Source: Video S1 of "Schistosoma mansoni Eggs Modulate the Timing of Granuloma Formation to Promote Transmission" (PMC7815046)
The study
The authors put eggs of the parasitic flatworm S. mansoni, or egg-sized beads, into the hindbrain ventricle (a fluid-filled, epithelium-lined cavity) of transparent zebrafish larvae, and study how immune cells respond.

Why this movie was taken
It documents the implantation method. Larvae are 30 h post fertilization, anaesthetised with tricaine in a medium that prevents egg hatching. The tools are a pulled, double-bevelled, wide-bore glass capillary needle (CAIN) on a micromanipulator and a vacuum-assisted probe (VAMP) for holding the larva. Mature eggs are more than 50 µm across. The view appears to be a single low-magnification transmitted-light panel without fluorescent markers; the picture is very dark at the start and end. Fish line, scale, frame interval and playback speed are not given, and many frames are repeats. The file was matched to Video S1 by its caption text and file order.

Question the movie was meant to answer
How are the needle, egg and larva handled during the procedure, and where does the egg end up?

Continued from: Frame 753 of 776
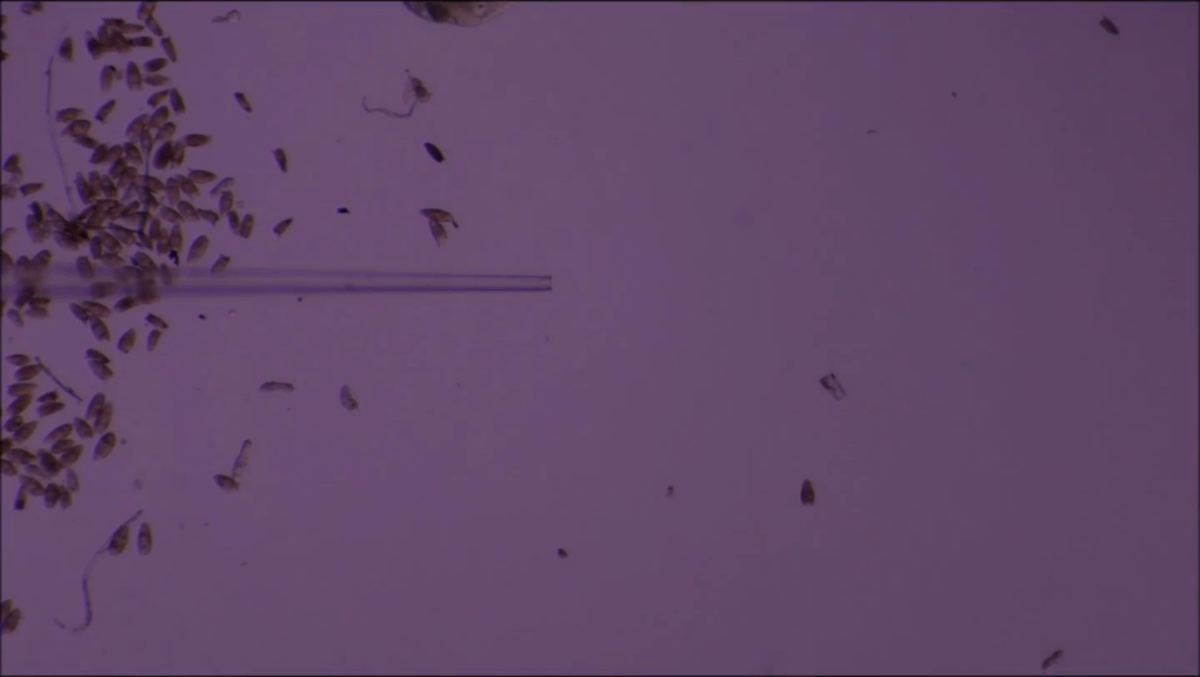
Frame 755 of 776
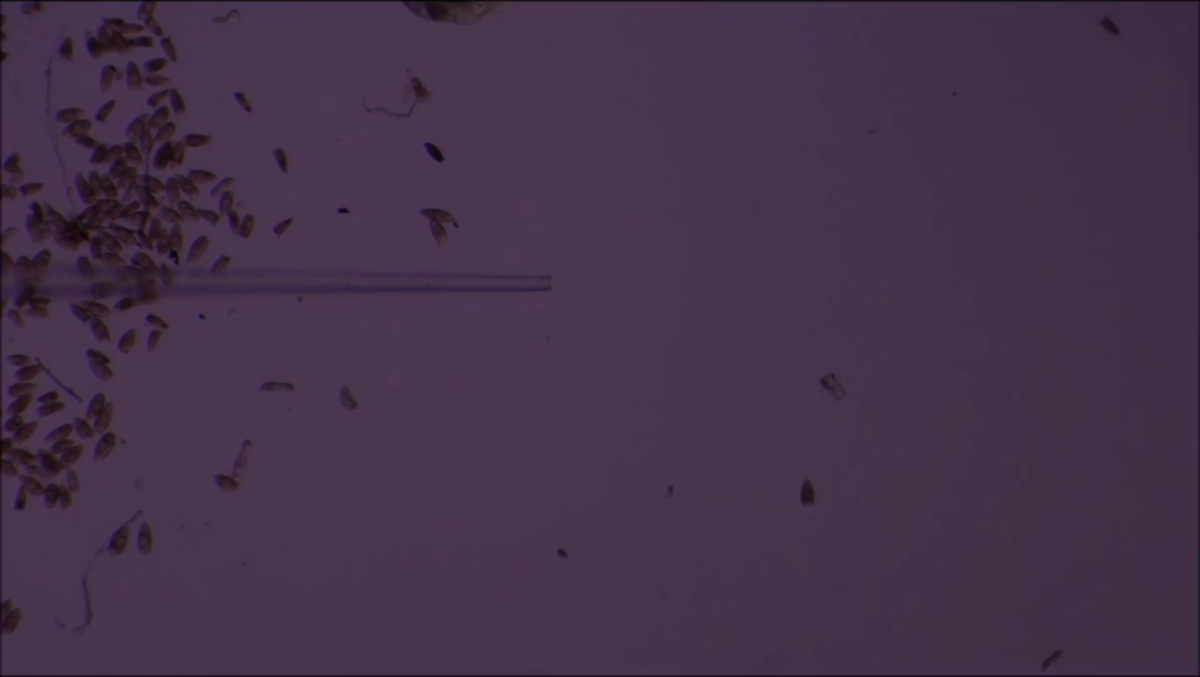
Neither the eggs nor any larva visibly changes here; the picture only fades, so the dimming says nothing about their physiology. The remaining eggs keep their positions and outlines beside the motionless, empty needle, and none visibly opens, which still fits the hatch-blocking medium, though so short an interval is weak evidence. A few pale, elongated bodies, one touching an egg, also stay put. They are probably debris, since a live, free miracidium would normally swim quickly on its cilia, but dead miracidia or empty shells cannot be excluded.

The rounded, granular body at the edge is probably a second zebrafish larva. It has a ring with a dark spot that looks like an otic vesicle with an otolith, and it was already there while the implanted larva was still being handled elsewhere in the field. It is therefore not the egg's host, which has left, so this frame adds nothing about egg retention, ventricle entry or larval survival.

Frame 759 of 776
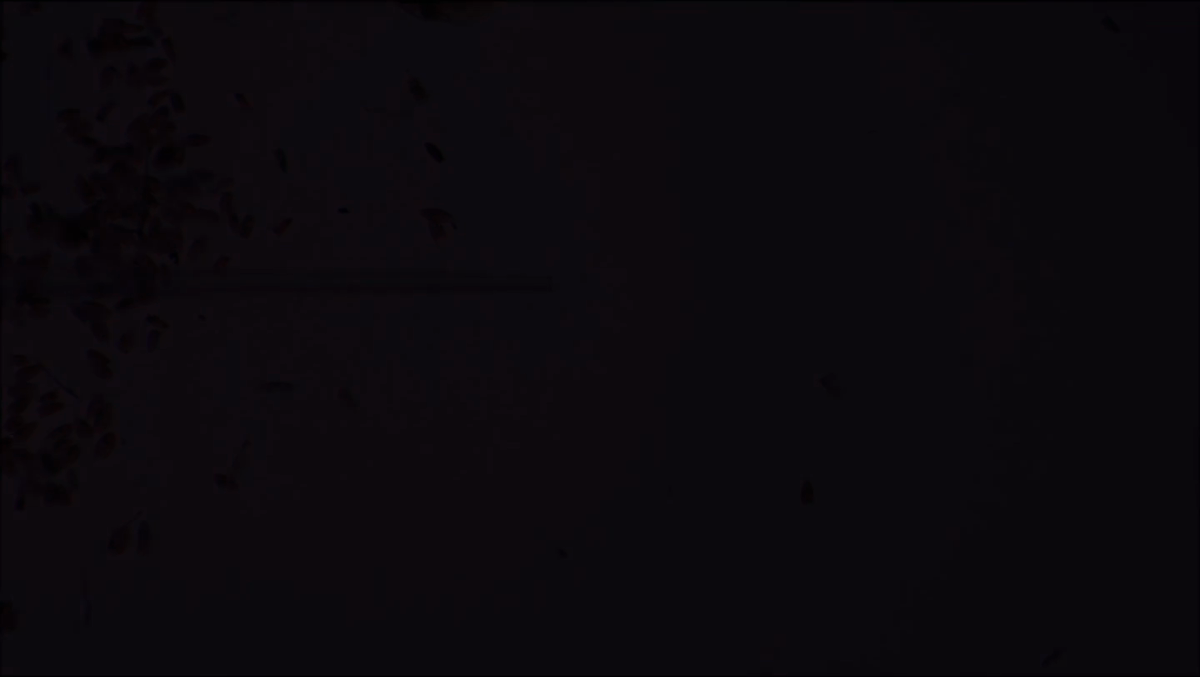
The eggs show no visible change as the movie fades almost to black. The remaining eggs keep their places beside the still, empty needle, and none visibly opens or drifts. The blotchy texture and blurred egg outlines come from the near-black picture, so they do not indicate shell damage or hatching. The probable second larva at the edge can no longer be judged, and the implanted larva is out of the field.

The evidence for the egg's fate therefore still rests on the earlier withdrawal, when it left the glass and travelled with the head behind the probable otic vesicle. That supports delivery to the hindbrain region, with the ventricle as the likely but unresolved site. Larval recovery, wound closure and any macrophage response to the egg lie beyond what this movie shows.

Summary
A zebrafish larva, immobilised by tricaine, receives a shelled fluke egg, probably through a cut in its head. The interval is unknown, so times are frame numbers. By frame 149 the VAMP holds the trunk by suction, with the yolk seated at its mouth and the head exposed. From 149 to 231 it presses the head onto a nearly still, empty needle; the head flattens, then slips forward at 229–231 while the VAMP stands still, so the skin was probably cut. From 231 to 271 the body pivots around the tip and is worked on until about four egg lengths of glass overlap the head. The larva slides off the needle at 273–283. A lone egg swings end-on and is held at the needle mouth at 393–397, then is pushed into the head outline by 553. The head is worked farther along the glass from 555. The egg leaves the mouth at about 615–617, and the larva is pulled away with it by 655. No twitch or yolk leak is visible before the larva leaves the field by 747. The body at the edge in the last frames is probably a second larva, visible from about 301.

A stray egg was probably also sucked into the VAMP at about 151–155, lodged beside the yolk, and came loose inside the tube at 633–637. It stays outside the larva.

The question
The movie answers the question partly. Handling is clear: tail-first holding by the VAMP (57–149), a probable opening incision (149–271), withdrawal (273–283), egg pickup (381–397), insertion mainly by moving the larva onto the needle (469–617), and withdrawal with the egg (627–655). The lone egg present at 27, 153 and 379 can be followed from its place onto the needle mouth and into the head, which supports its transfer. At 677 it lies behind the probable otic vesicle, inside the dorsal head margin, and it stays there during small movements and the start of the final sweep at 735–739. That fits the hindbrain ventricle, the stated target of incision and egg passage in related work (PMC7845976), but one unlabelled view cannot show the ventricle wall, so lodging in brain or under skin remains possible.

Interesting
1. Some eggs may have opened before filming. A pale, elongated body touches one egg, and another egg looks split (43, 153, 379, 749). These could be a dead miracidium and an empty shell, or host debris. Confidence is low. Higher magnification and miracidial DNA or cilia staining would test this.

2. The eggs differ in darkness, and one is almost black (43–749). This could reflect death, degeneration or just orientation. Confidence is moderate that they differ and low about why. Viability dyes or scoring miracidial movement before implantation, then comparing macrophage recruitment, would show whether it matters.

3. The head flattens during the incision and regains its rounded folds by about 291, so brain and skin seem largely elastic. Confidence is moderate, since turning of the head contributes. Cells could still be damaged. Calcium imaging and cell-death staining, comparing incision only, bead and egg, would separate mechanical injury from the response to the egg.

